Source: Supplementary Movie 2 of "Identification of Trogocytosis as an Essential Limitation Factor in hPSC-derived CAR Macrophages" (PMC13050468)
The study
The authors make macrophages from human iPSCs carrying a chimeric antigen receptor (CAR) against CD5, a T-cell surface protein, and test how they act on tumour cells that display CD5.

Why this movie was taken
To watch live contacts between macrophages and target cells. GFP-expressing CAR macrophages (green; GFP is made from the CAR construct) were plated on coverslips for 12 h, then K562 leukaemia cells expressing a CD5-mCherry fusion (red; K562 has no CD5 of its own) were added at 1:1. Single panel: green and red fluorescence over a transmitted-light image, fixed confocal plane, 37 °C. Images were taken every 30-60 s; exact interval, total duration and time since mixing are not given, and no clock is printed. Scale bar 10 µm. The supplement labels two movies S2; the other shows GFP macrophages without the CAR. File order points to the CAR movie, but this is not certain.

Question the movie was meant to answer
What happens to the red cells, and to the red CD5-mCherry signal, when macrophages and target cells are in contact?

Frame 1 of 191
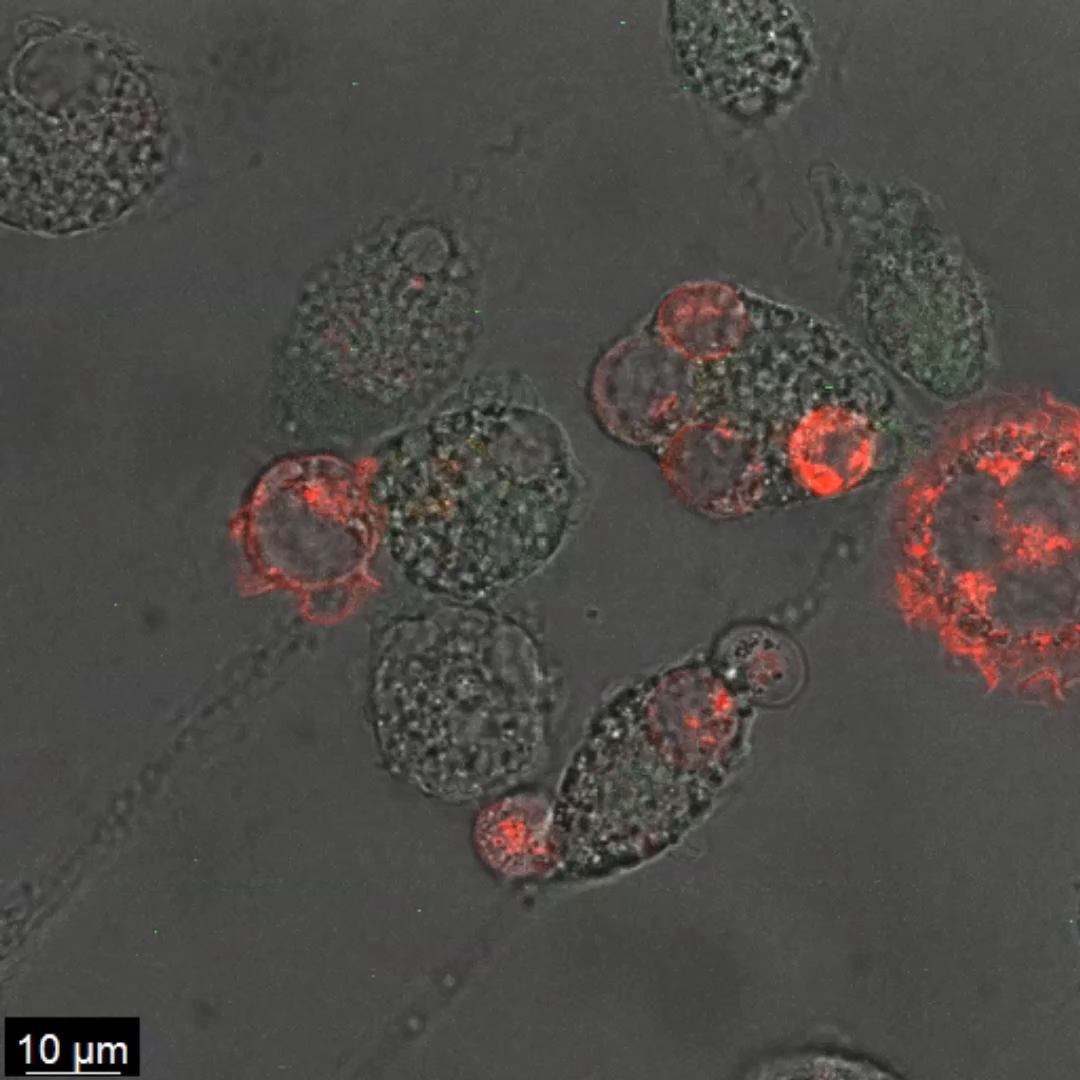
CAR macrophages are meeting K562 leukaemia cells that carry CD5-mCherry, a membrane protein whose signal marks the target's surface and its internal membrane stores. In CAR macrophages generally, antigen binding clusters the receptor and drives actin to wrap the target. The macrophage may then engulf it whole into a phagosome that fuses with lysosomes, or bite off pieces of membrane (trogocytosis). mCherry tolerates acid fairly well, so its signal can outlast the swallowed cell. The movie can therefore test whether targets are eaten, nibbled or merely held.

Recording begins with the encounter well under way. One granular, weakly GFP-positive macrophage holds three CD5-rimmed bodies at one end and a much brighter one at the other. Its neighbour below appears to contain one body and has a round body attached at each end. The bodies lying within or indenting the macrophages' outlines are probably engulfed or partly engulfed targets, although a single plane cannot always separate inside from pressed against the surface. A blebbing K562 cell touches another macrophage that already contains mCherry-positive puncta, consistent with earlier uptake or nibbling. Other macrophages carry little or no mCherry, so engagement is uneven. Without the control, none of this can yet be credited to the CAR.

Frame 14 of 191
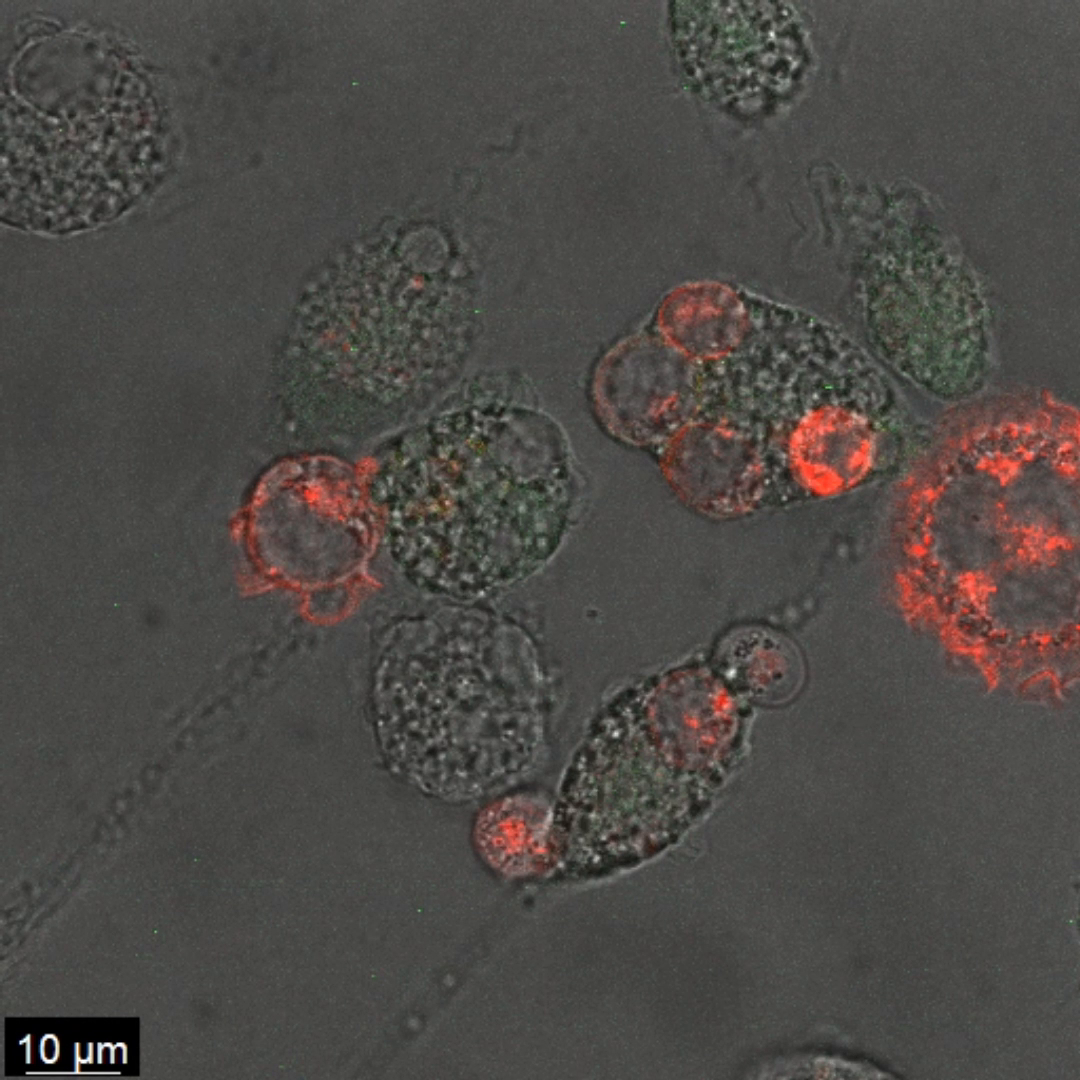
Nothing measurable happens in this interval: the macrophages keep hold of the same targets, with no new engulfment, release or clear transfer of CD5-mCherry. The four bodies in the upper macrophage keep their size and rims, and the brightest one stays bright, so neither digestion nor quenching of mCherry is detectable yet. The two bodies at the ends of the lower macrophage are neither drawn in nor let go.

The stillness extends to structures that should move quickly. In living cells, a bleb usually swells and retracts within a minute or two and ruffles remodel just as fast, yet the bleb on the held K562 cell and the ruffles on the large one keep their outlines. At 30-60 s per frame, 13 steps would span about 6-13 min, so either these surfaces are unusually static or, more likely, the file repeats or interpolates images and less time has passed. The lack of change therefore cannot yet be read as stalled phagocytosis.

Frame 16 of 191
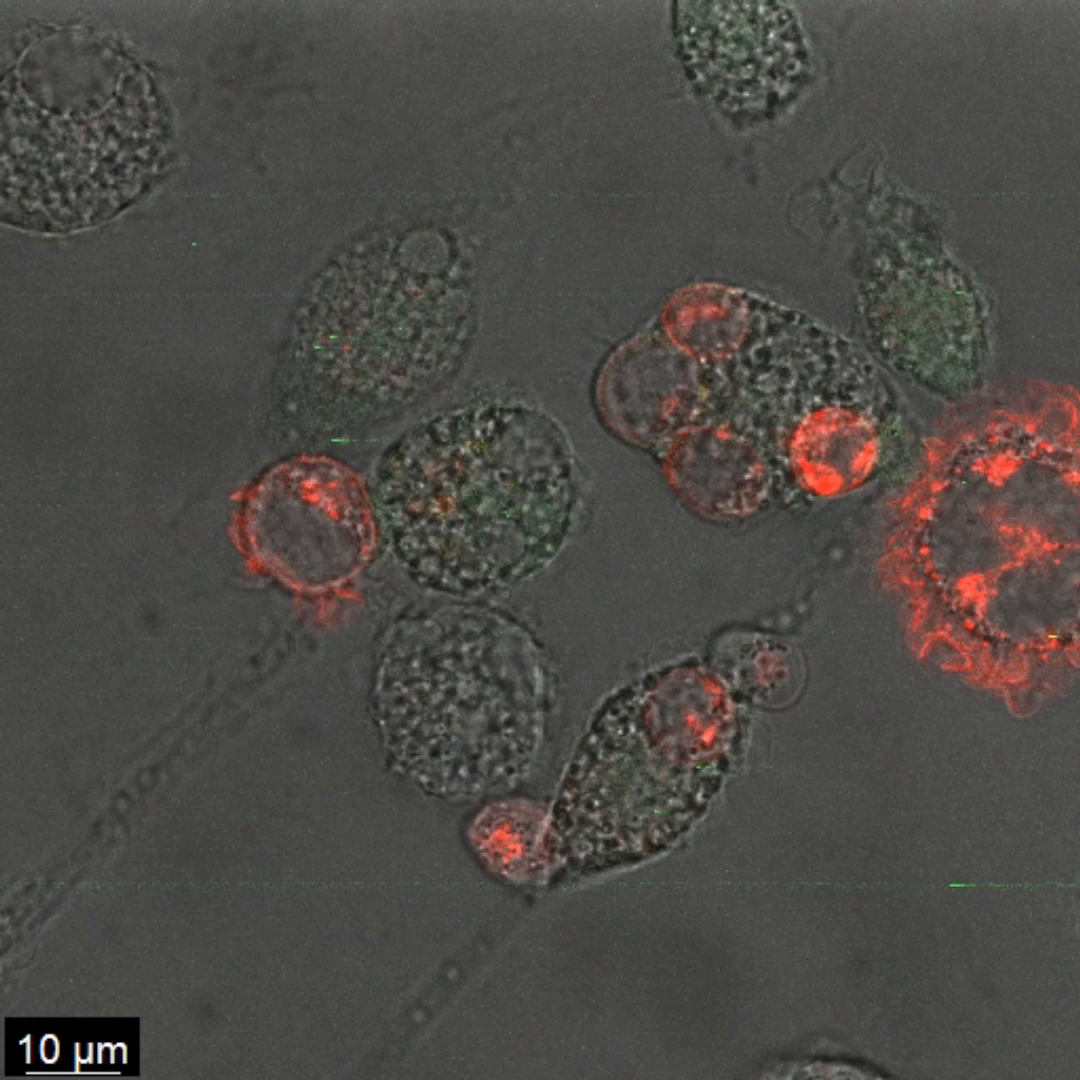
The K562 cells are alive and remodelling their surfaces, while the macrophages keep what they hold. The K562 cell beside the puncta-containing macrophage has lost its rounded bleb, leaving crumpled CD5-mCherry-positive folds there, and its small knob at the contact is gone. It still lies against the macrophage, which shows no clear gain in mCherry, so the knob probably retracted or left the plane; a bite is not demonstrated. The large K562 cell has reshaped its ruffles, probably by actin turnover, and a macrophage above it has spread a thin membrane fringe at its far end.

The four bodies in the upper macrophage keep their rims and brightness. In the lower macrophage's enclosed body, mCherry patches have shifted without obvious loss, so digestion is still not evident.

So much change in two frames after thirteen still ones supports repeated images in the file: the earlier stillness was not cellular arrest, and frame count cannot give rates.

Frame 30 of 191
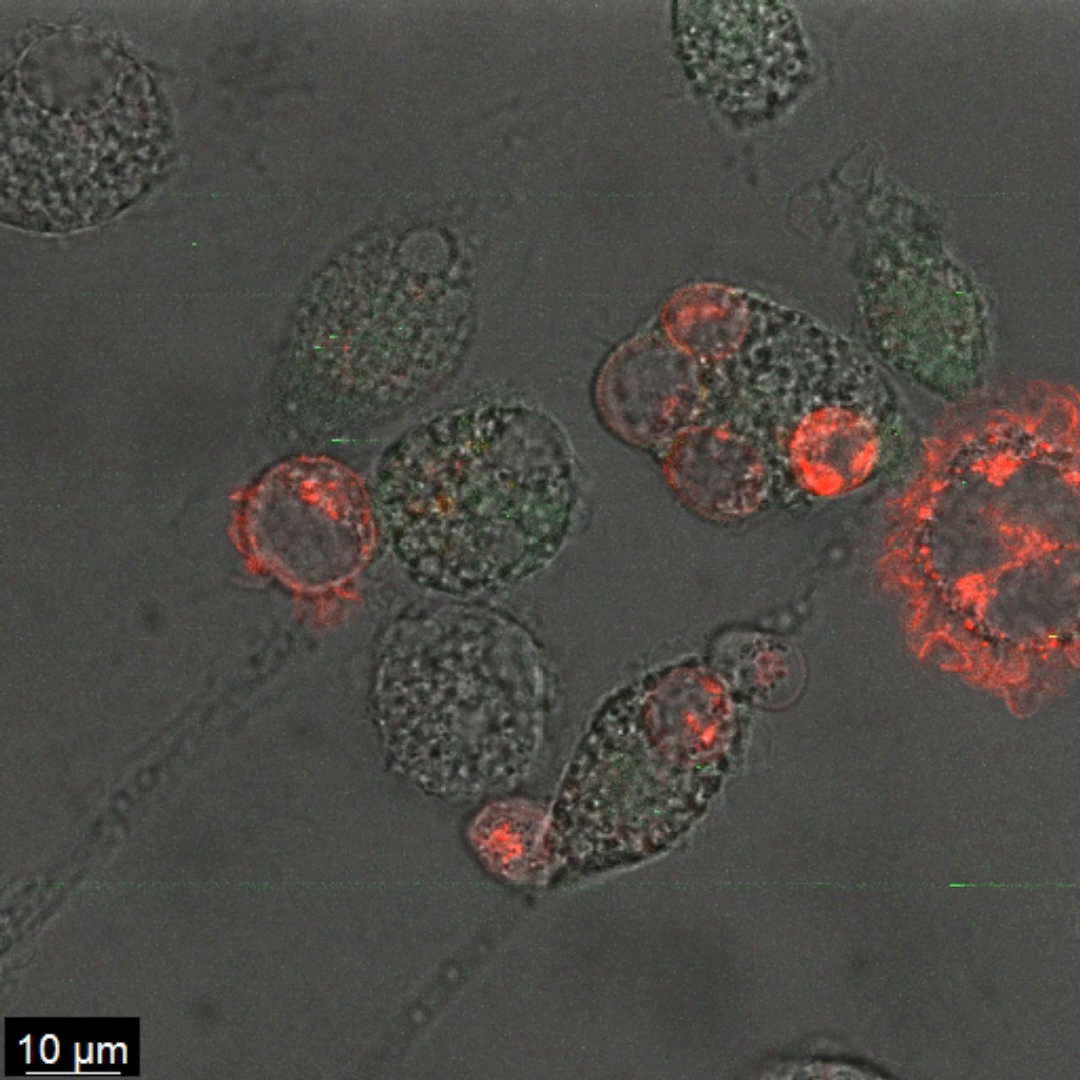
The cells show no new behaviour here: this stretch almost certainly repeats one acquired image. The folds on the held K562 cell, the ruffles of the large one and the fringe on the upper macrophage keep the same outlines, and even the stray detector specks stay in place. The unchanged CD5-mCherry in the enclosed bodies is therefore not evidence that digestion has stalled or that the macrophages are merely holding targets.

Two still runs of about 14 frames, separated by one abrupt change, suggest that each acquired image is held for roughly 15 frames. If so, the earlier bleb loss and ruffle reshaping took one 30-60 s step, a normal pace for actin-driven surface remodelling. The whole file would then hold only about 13 images, separated by 12 steps, or some 6-12 min. That is long enough to catch ruffling or a bite, but probably too short to follow complete lysosomal breakdown of a swallowed cell.

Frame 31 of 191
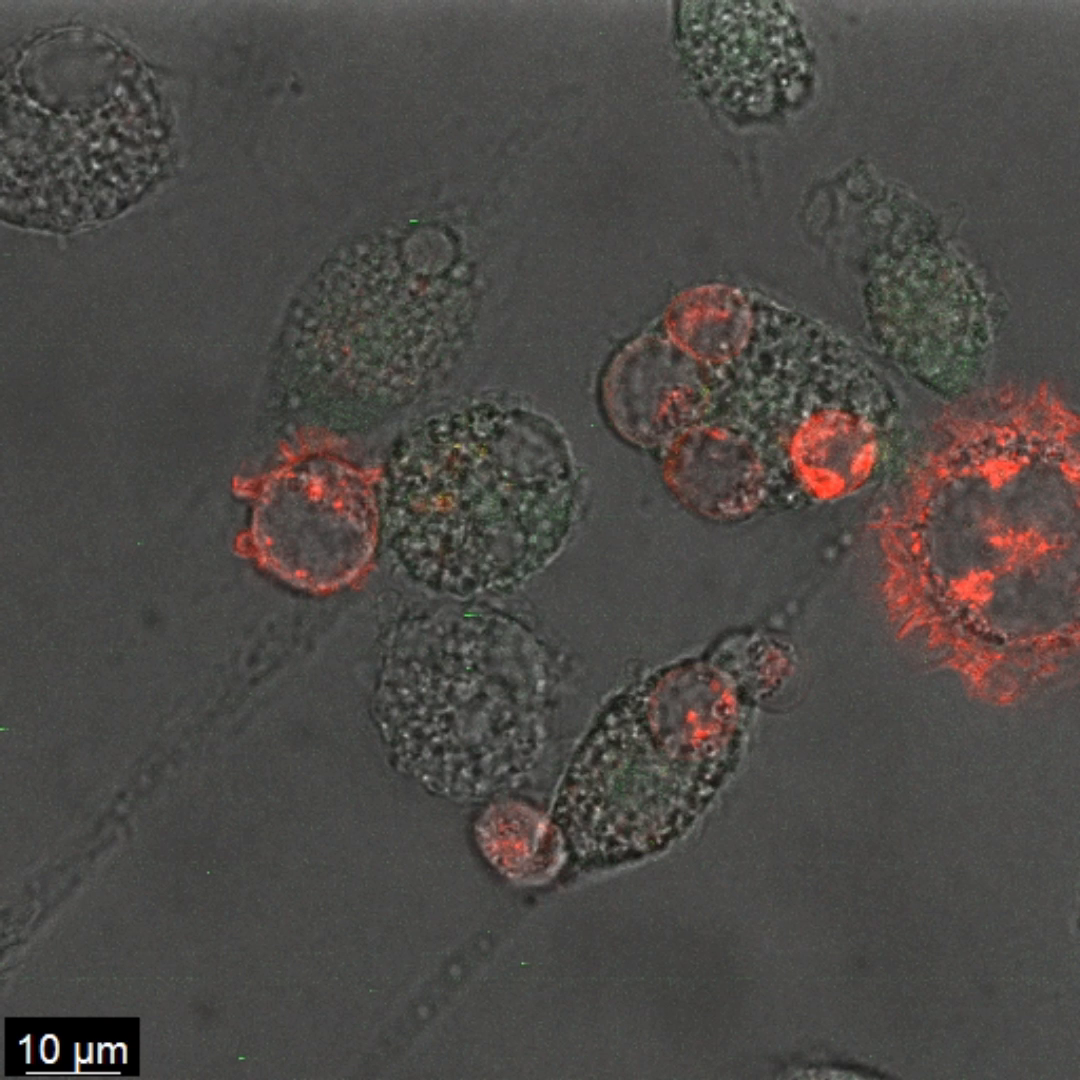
The held K562 cell is actively moving its surface folds. The CD5-mCherry-rich folds on its lower side are gone, and new ones crown its upper side, reaching toward the two macrophages beside it. The large K562 cell has also reshaped its ruffles, now with more spiky projections. Both changes probably reflect actin-driven protrusion and retraction by living targets; neither macrophage shows a phagocytic cup or a clear gain in mCherry. The fringe of the upper-right macrophage has drawn into rounded lobes, so this cell too is remodelling its membrane.

Bodies already taken up or attached behave differently: the four in the upper macrophage keep their smooth rims and mCherry, without ruffling. In the lower macrophage, mCherry patches inside the enclosed body have rearranged. The body attached at its upper end has a fainter outline around a more prominent granular core, but its full width and core mCherry are unchanged, so it has probably tilted or shifted in focus rather than shrunk. Digestion remains unproven.

The change arrives 15 frames after the last one, supporting the estimate of one acquired image per 15 frames.

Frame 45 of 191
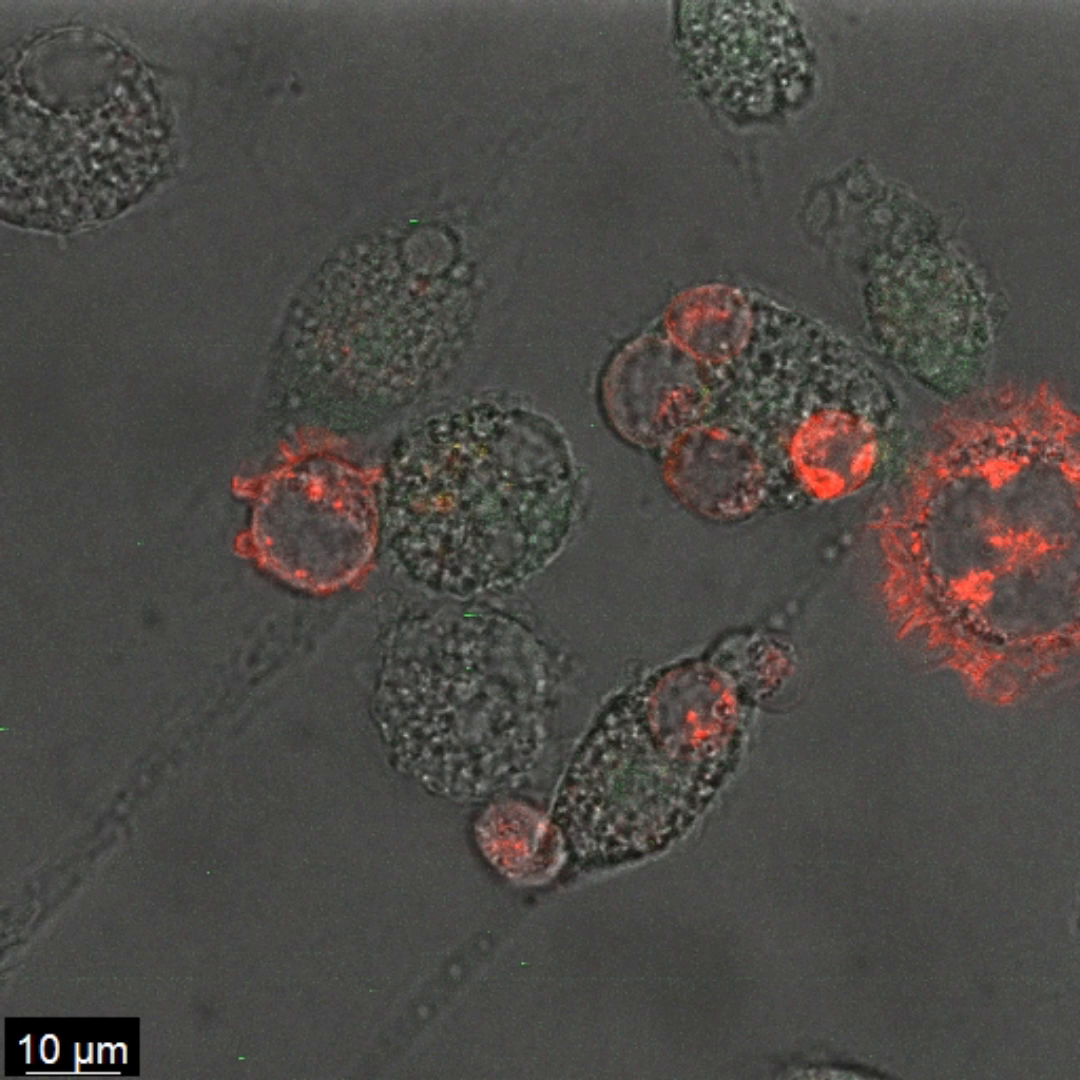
The system shows no new step here: the held K562 cell keeps the same folds, the large one the same spikes, and all enclosed and attached bodies the same mCherry pattern. This is the third still run, so it again reads as one held image, not as macrophages pausing or failing to digest.

The held view does sharpen one point. At the flat contact between the K562 cell and the puncta-containing macrophage, CD5-mCherry forms only a thin rim, with no obvious build-up and no macrophage arms wrapping the target. At this moment and in this plane, the pair is touching rather than visibly engulfing.

That macrophage's puncta carry signal in both the GFP and mCherry channels. Since GFP dims in acidic lysosomes, they could be autofluorescent lysosomal material. However, a GFP-positive macrophage in the same field that touches no target has no such puncta, and neither do the GFP macrophages in the paper's other movie that is probably the no-CAR control. Earlier uptake or nibbling therefore remains a fair reading, though the transfer itself was not seen.

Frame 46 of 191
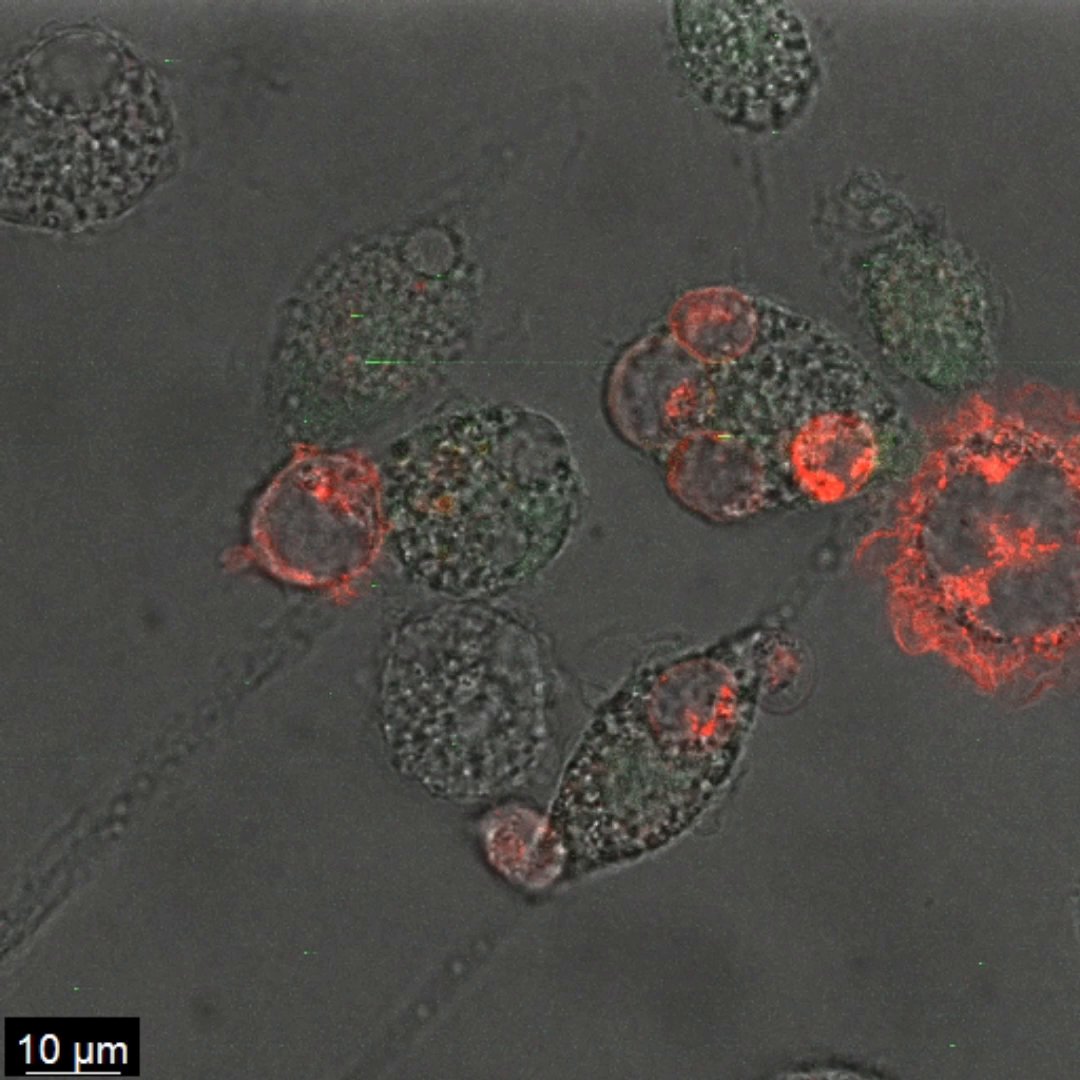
The free K562 cells keep remodelling their surfaces, while the macrophages hold their targets without visibly advancing an engulfment. The held K562 cell has lost its upper crown of CD5-mCherry folds and now protrudes from its lower side, away from the macrophages. The large K562 cell has exchanged many spikes for broad, curling ruffles, probably as actin shifts from bundled to sheet-like protrusions. Neither neighbouring macrophage shows a cup or clear mCherry gain.

The macrophages are active too: the upper-right one has recast its lobes as crumpled folds, and the lower one's rounded bulge beside its upper attached body has flattened. That body again shows its thin outline, at much the same width, around a granular mCherry core, perhaps a blister on a dying cell.

The lower macrophage's other attached body has dimmed to about a third of its first mCherry signal over the last two images. Its outline persists, so it has more likely rotated or moved out of the plane than been stripped of CD5. Within the macrophage, mCherry patches have gathered toward one side of the enclosed body. The upper macrophage's four bodies keep their rims and signal, so digestion remains unproven.

